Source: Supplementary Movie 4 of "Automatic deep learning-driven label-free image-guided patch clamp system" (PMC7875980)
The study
The authors build an automated system that finds neurons in unstained, living neocortical slices (350 µm thick, from rat or from human surgical tissue), steers a glass micropipette to a chosen cell and makes a whole-cell patch clamp recording. Brain tissue is elastic, so a moving pipette can deform it; the software therefore includes a tracker for the target cell.

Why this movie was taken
It gives examples of the lateral (in-plane) part of the tracker, which uses a template image of the target and the Kanade-Lucas-Tomasi feature tracker. Images are label-free infrared DIC, 40x water immersion; there is no fluorescent marker and grey levels are optical contrast only. One camera view sits between black side bars. An on-screen label says the + signs are detected feature points used for tracking; the red outline around them is presumably the tracked region. Several examples probably follow one another. Species of each example, frame interval and scale are not stated, and many frames are repeats.

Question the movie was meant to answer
Where is the targeted region in the image over time, and how does the tracking box behave relative to it?

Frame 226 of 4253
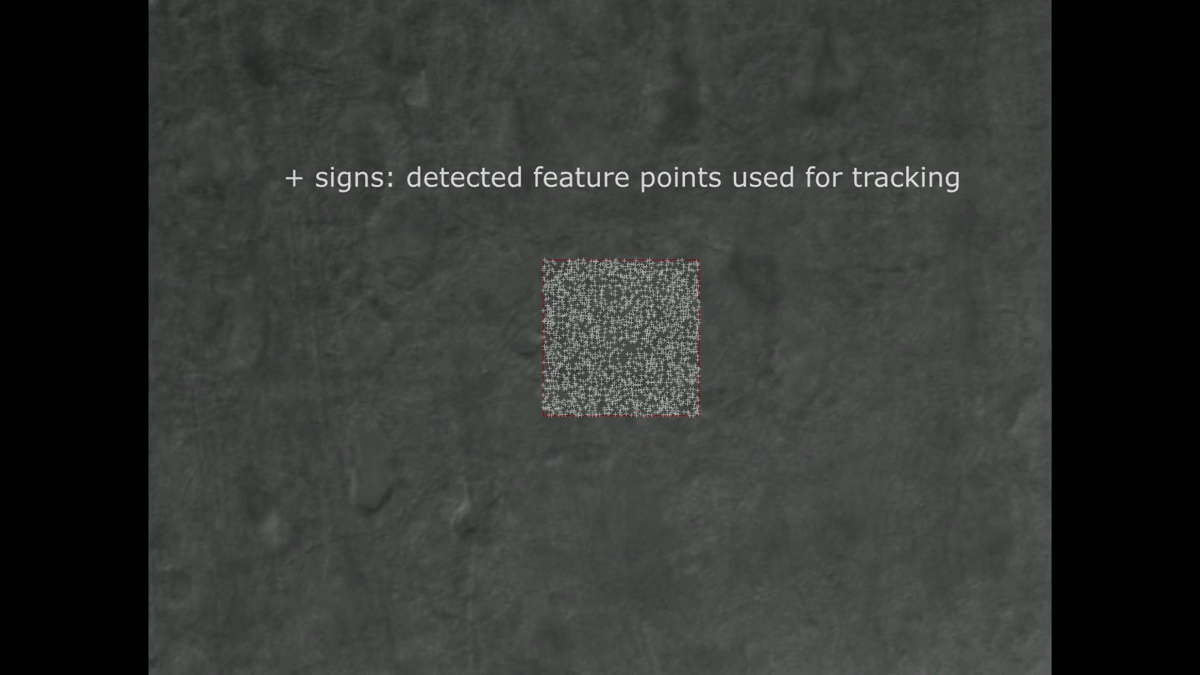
The system is living neocortical tissue, an elastic feltwork of neuronal somata, dendrites, axons, glia and capillaries, joined by adhesions and extracellular matrix. In such slices, neurons keep their membrane potential and synapses for hours if oxygenated, and whole-cell recording requires a glass tip to seal onto the membrane of one soma. Because the cells are mechanically coupled through the neuropil, an advancing pipette usually pushes or drags the target along with its neighbours, and the tissue partly springs back when the load is removed. The experiment probes that displacement by following the tissue's own texture, since DIC turns refractive-index gradients at membranes and processes into contrast.

Here the tissue looks undeformed: no pipette is visible, and a single frame cannot reveal movement. Faint, smooth-edged rounded profiles around the target are probably somata lying in or near focus, while long parallel streaks to one side may be apical dendrites or fibre bundles. A few small, sharper-edged bodies could be damaged cells or vessel fragments. Feature points fill the square target region almost uniformly, so the tracker is sampling surrounding neuropil as well as any soma there. The markers hide that cell, so its type and health cannot be judged.

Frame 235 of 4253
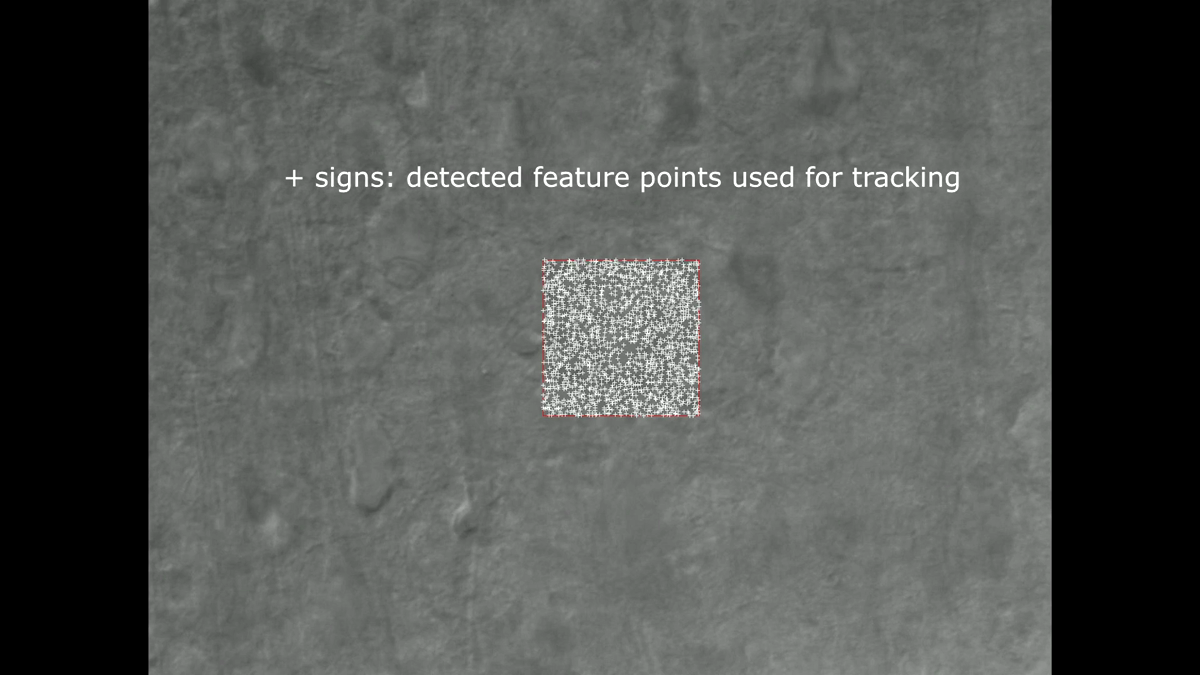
The tissue stays mechanically at rest: somata, streaks and sharp-edged bodies keep the same positions and outlines, and the target region with its feature points has not shifted. The overall brightening is a video fade-in, since the label and markers brighten too, so it does not report swelling or any other change in the cells' optical properties. With no pipette in view, there is no visible load on the neuropil, and this serves as the undeformed reference for any later displacement.

The clearer contrast does help with the anatomy. One soma-sized profile well away from the target tapers along roughly the same axis as the parallel streaks, as a pyramidal neuron does where its apical dendrite leaves the cell body. That modestly supports reading the streaks as apical dendrites, though fibre bundles remain possible. The target cell itself is still hidden beneath the markers.

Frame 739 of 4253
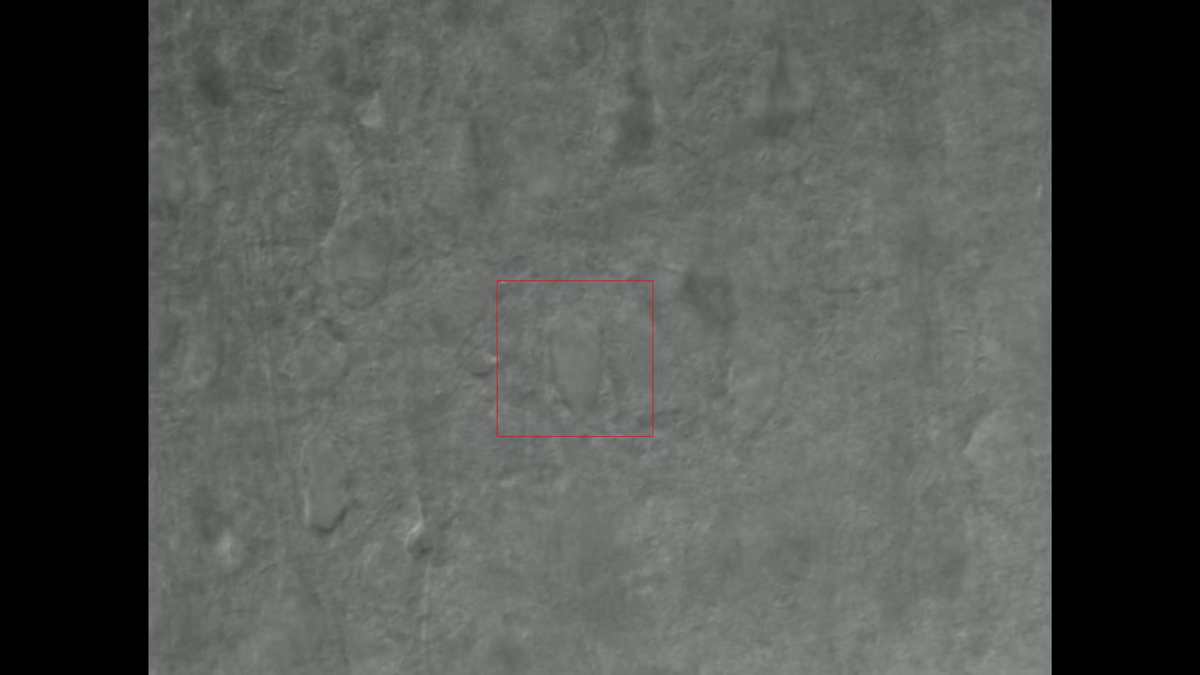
The tissue is being carried past the objective as one unit, not deformed. The target soma moves well to one side, then reverses and passes its starting point, while the pyramidal-like profile, the dark neighbouring body and the sharp-edged bodies shift by the same distance and direction, keeping their spacing. A pipette would normally displace nearby neuropil most, with the effect fading with distance, and none is visible. This example therefore probably shows stage or microscope movement, and says little about tissue elasticity.

With the markers gone, the target appears as a pale, smooth, elongated soma roughly parallel to the streaks and narrowing at one end. That fits a pyramidal or other elongated neuron, but shape alone cannot settle its type. Its low-contrast surface, without obvious swelling or shrinkage, is compatible with a healthy cell. The tracking region keeps the soma in the same relative place throughout, because the surrounding membranes and processes retain their arrangement and so their texture.

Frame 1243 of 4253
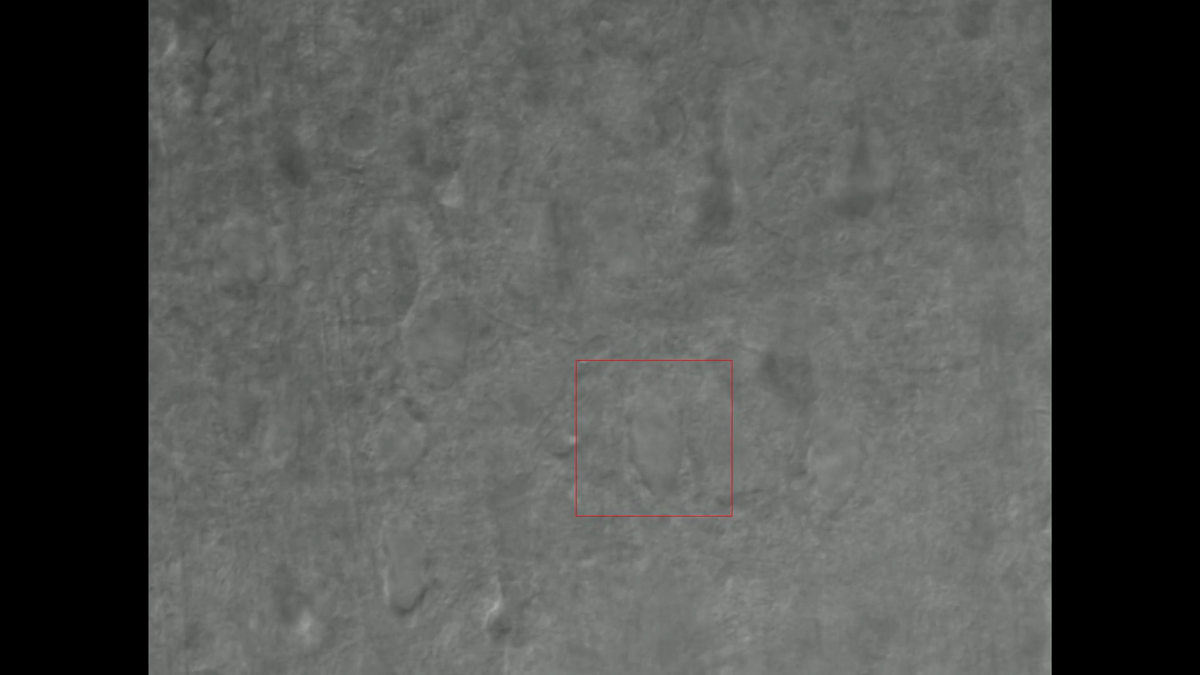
The tissue is still being carried as a rigid sheet, now in two directions. The target soma travels far to one side, almost pauses, returns past its earlier position, then shifts along the streaks and partly reverses. Neighbours near and far keep their spacing from it, with no visible rotation or stretch. Neuropil loaded locally, especially with aligned fibres, would probably strain unevenly, so stage or microscope motion remains the best explanation; no pipette is visible. The soma stays at the same place within the tracking region even through the reversals, because the membranes and processes around it keep their arrangement.

Two dark, tapered profiles narrow toward the same side, as neighbouring pyramidal cells with aligned apical dendrites would; their darkness could mean shrinkage or simply a different focal depth. The target narrows toward the opposite side, which weakens the earlier suggestion that its taper marks an apical dendrite. Its smooth outline shows no clear swelling or shrinkage.

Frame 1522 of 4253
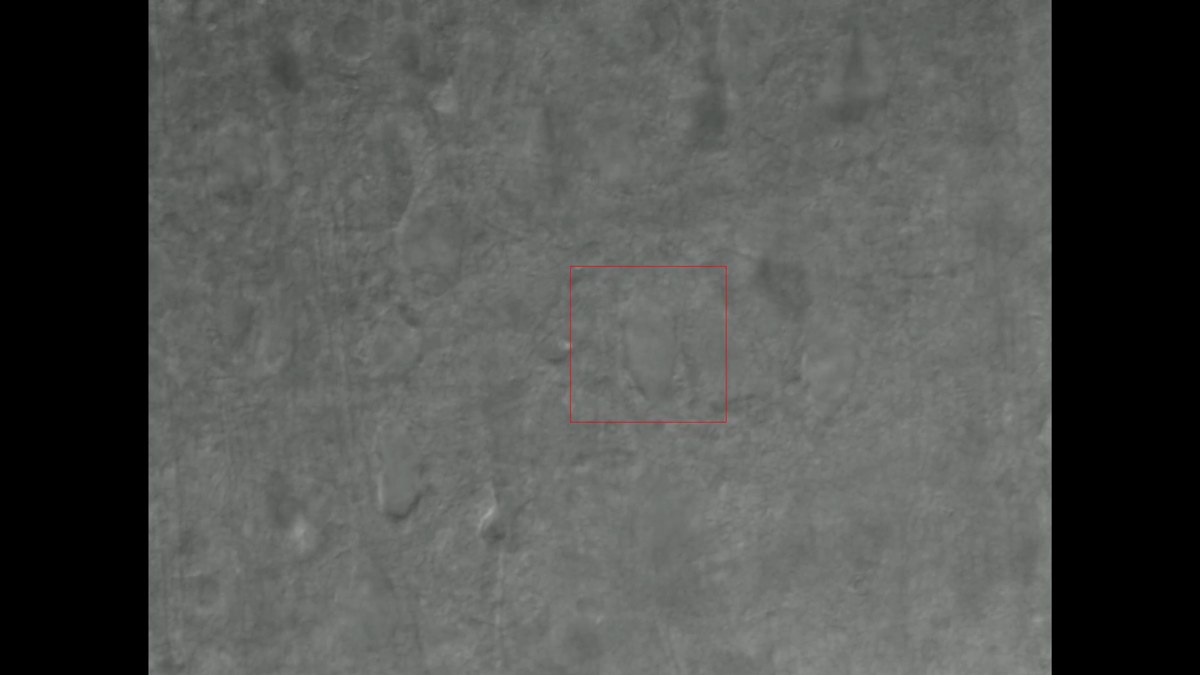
The tissue still moves as an intact sheet, now almost wholly along the fibre axis. The target soma is carried toward the side the dark pyramidal-like profiles point to, slows, reverses and recovers more than half of that distance, with only slight sideways drift. Those profiles, the dark neighbour and the sharp-edged bodies match its displacement, so the neuropil shows no measurable stretch, shear or local recoil. A slowing reversal could resemble elastic rebound, but a rebound should fade away from the load; this uniform shift again fits stage or microscope motion. The soma's outline and its place in the tracking region persist because its surroundings are not rearranged.

At the far point of the excursion, deeper-lying or out-of-focus tissue beyond the target shows an oblique process that widens into a dark body, narrowing toward the same side as the pyramidal-like profiles. It is probably another pyramidal neuron's apical dendrite, which modestly supports a shared cortical polarity.

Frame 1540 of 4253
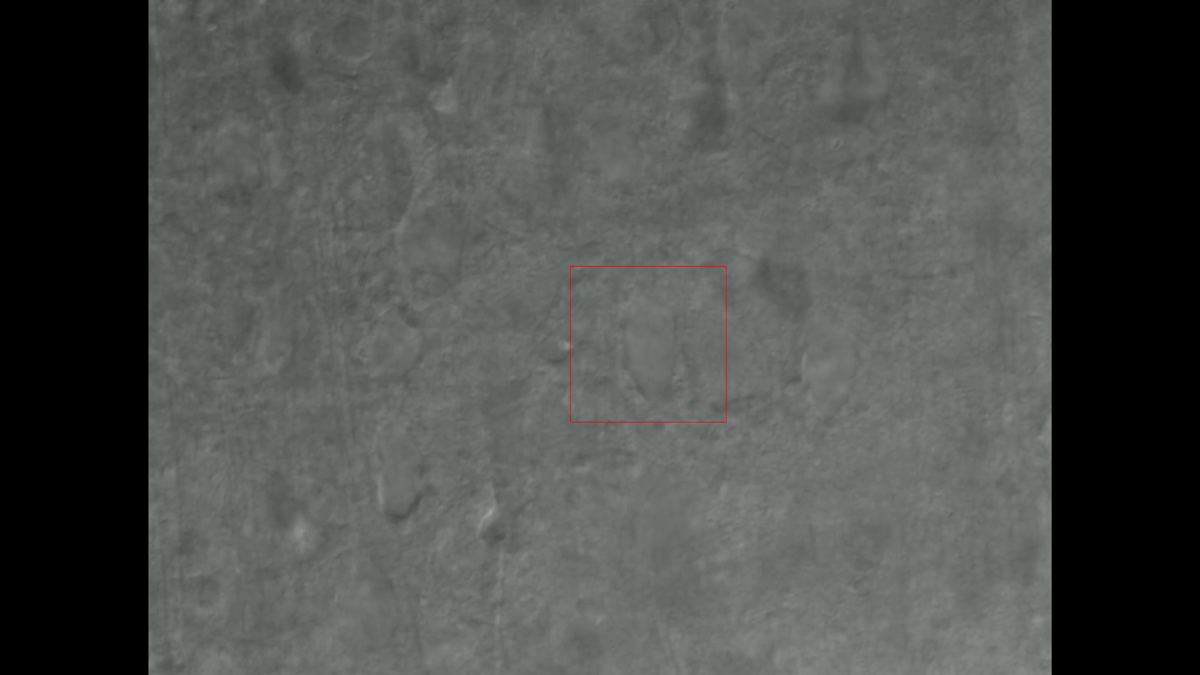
The tissue has come to rest: the target soma, the dark pyramidal-like profiles and the sharp-edged bodies hold their positions and spacing throughout, and the soma keeps its place within the tracking region. The slight changes in neuropil grain are no larger than image noise or compression, so they do not report movement of organelles or processes.

The stop modestly supports the earlier reading of whole-slice transport. Brain tissue is viscoelastic, and in other mechanical tests it goes on creeping or relaxing after a load changes. Here no residual drift follows the partial return, as expected if a stage stopped and the neuropil was never strained. The interval is short, however, and some of these frames may be repeats, so slow relaxation cannot be excluded. The soma's unchanged outline likewise shows only that no rapid swelling or shrinkage is visible.

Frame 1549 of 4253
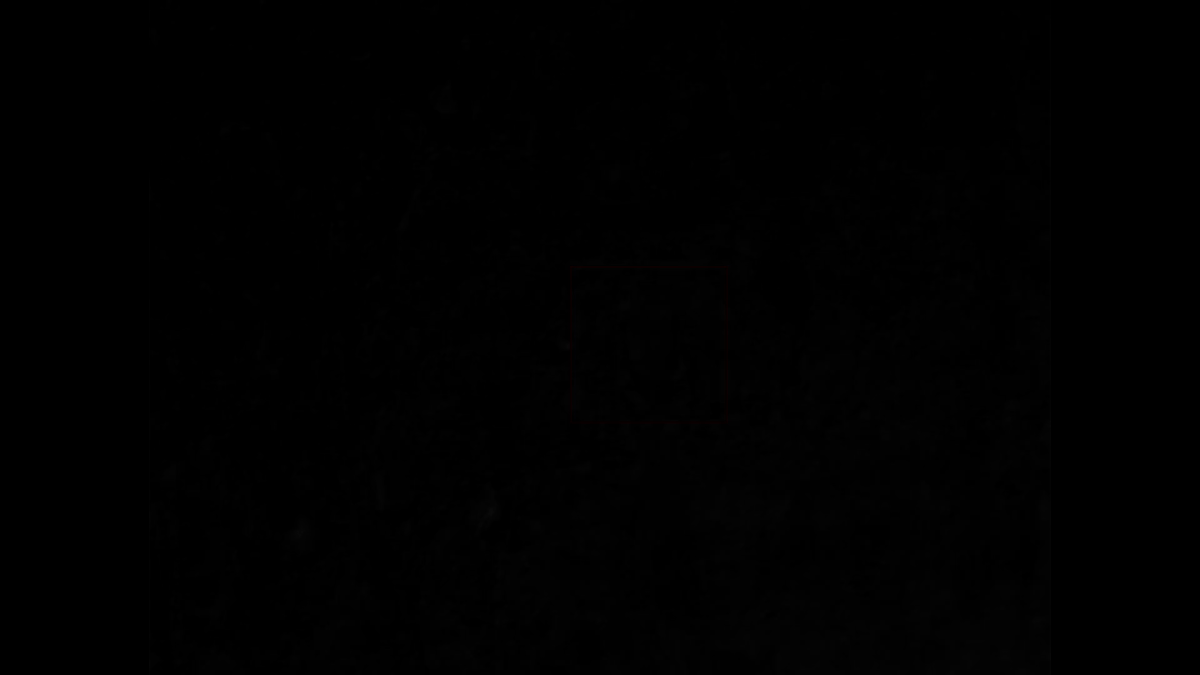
The tissue did not visibly change before this example ended: while it can still be made out, the target soma, the dark pyramidal-like profiles and the sharp-edged bodies stay in place, and the soma keeps its position within the tracking region. The darkening is a video fade-out, since the outline dims along with the cells, so it does not report any loss of refractive-index contrast such as dying or swelling neurons would show.

The example therefore closes with the slice displaced but apparently unstrained, and with the target's membranes and neighbouring processes in their original arrangement. That intact local texture is probably why the soma could be followed through each reversal. How the neuropil yields and recovers under a pipette remains untested here, because no tip was ever seen to load it. Any tissue that appears next may be a different slice, so these positions and cell identities should not be carried over.

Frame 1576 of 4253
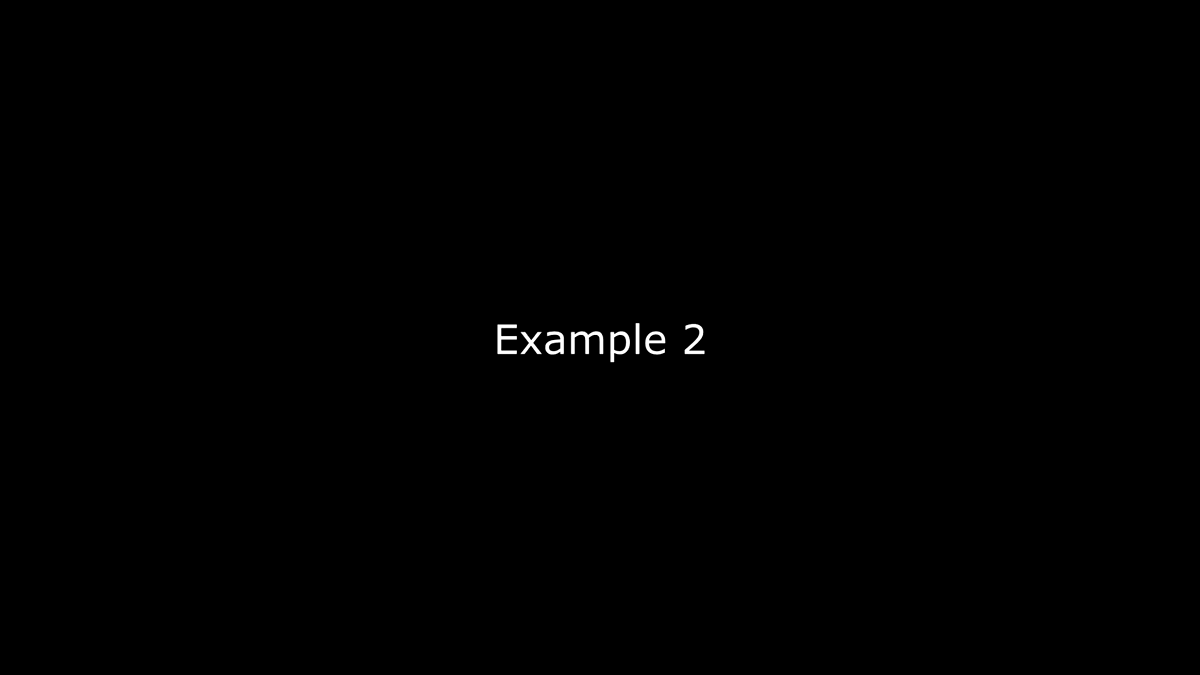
No tissue is in view: the first example has ended, and a title card announces a second, so this interval gives no evidence about neurons or neuropil. The cut also breaks continuity. The next cells may come from another field, slice or species, and neither the first target's resting position nor its apparent health carries over.

The open biological question is how living neocortex moves when it is loaded. In the first example every soma kept its spacing, as expected of a slice carried whole. If a pipette presses on the tissue in the second, the coupled neuropil should instead move unevenly, with cells near the tip displaced most, distant ones less, and a slow, perhaps incomplete recovery after release. Comparing the target's path with that of distant somata would separate these two cases.

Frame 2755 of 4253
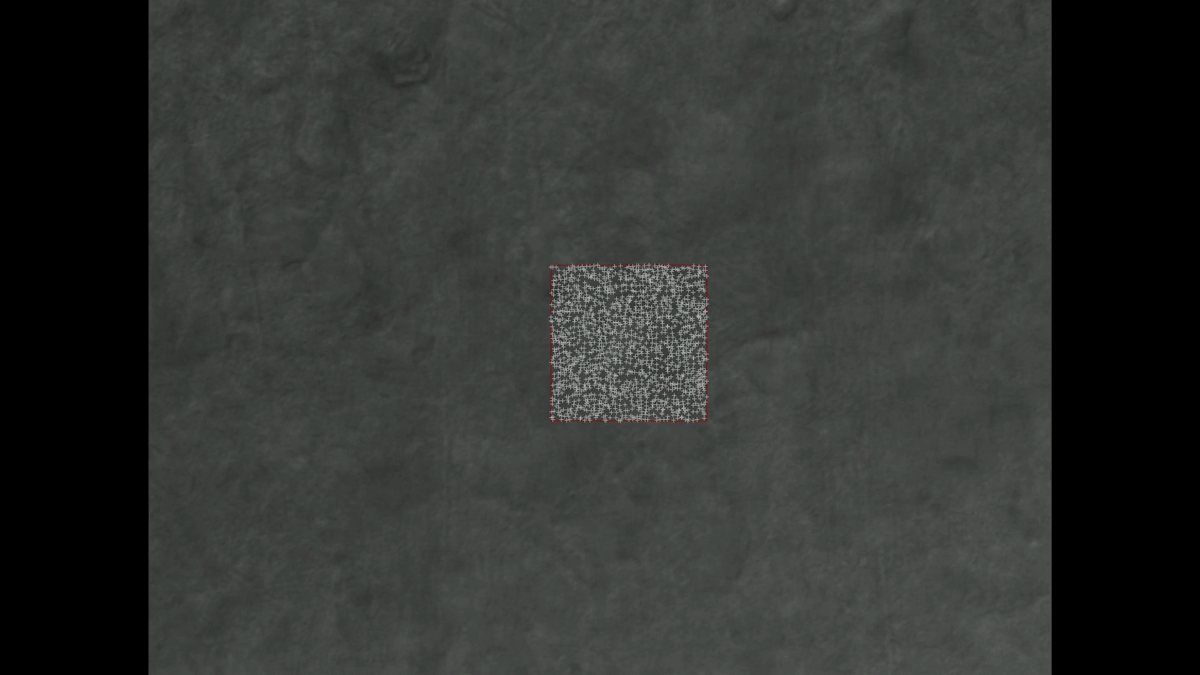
The living slice has now been shown in a second example, and a third begins here. In the second, the target was a pale, rounded soma beside a dark, elongated body, and the first example's dark pyramidal-like profiles and dark neighbour reappeared with their spacing unchanged, so this was the same tissue. It was carried sideways, back past its start and far to the other side, then both ways along the fibre axis, ending almost where it began. Near and far cells moved together, with no visible neuropil strain and no pipette, so stage or microscope motion is again likely. The soma slipped by only about 3% of the tracking region's width; the surrounding tissue slipped equally, as expected of tracking error, not movement of the cell.

The third field looks undeformed, although one frame cannot show motion. Part of its texture matches tissue exposed in the second example, so it adjoins that area, on the side toward which the dark profiles narrow. Apical dendrites usually point toward the cortical surface (PMC5440592), so this field is probably nearer the pia. A rounded profile with a curved edge beside the target is probably a soma slightly out of focus, and a paler tapering one could be pyramidal. Greater depth could blur the neuropil, but the dimmed markers suggest a fade-in, so weak contrast does not report poor health. Feature points hide the target.

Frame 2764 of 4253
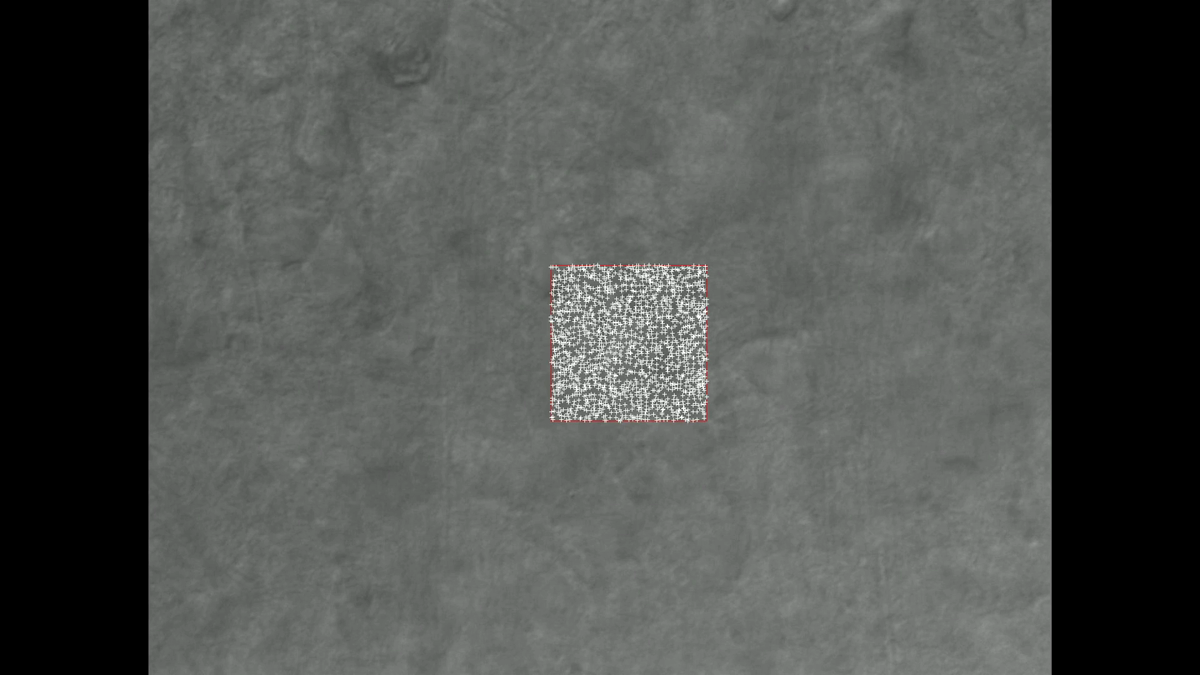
The tissue stays at rest: the rounded profile beside the target, the pale tapering one and the small sharp-edged bodies keep their positions and outlines, and the target region has not shifted. Markers and tissue brighten together as the fade-in finishes, so no change in the cells' optical properties is implied. No pipette is visible, so this remains the unloaded reference.

With the fade nearly or fully over, the neuropil still looks blurred, so dimming explains only part of the weak contrast noted earlier. The rest is probably scattering by overlying membranes and myelin, or a focal plane between somata. The profile beside the target shows one curved edge clearly while the rest merges into the neuropil, as a soma partly out of focus would; a vessel wall is also possible. The pale tapering profile remains compatible with a pyramidal soma, but no dendrite can be followed from it with confidence. The target itself is still hidden.

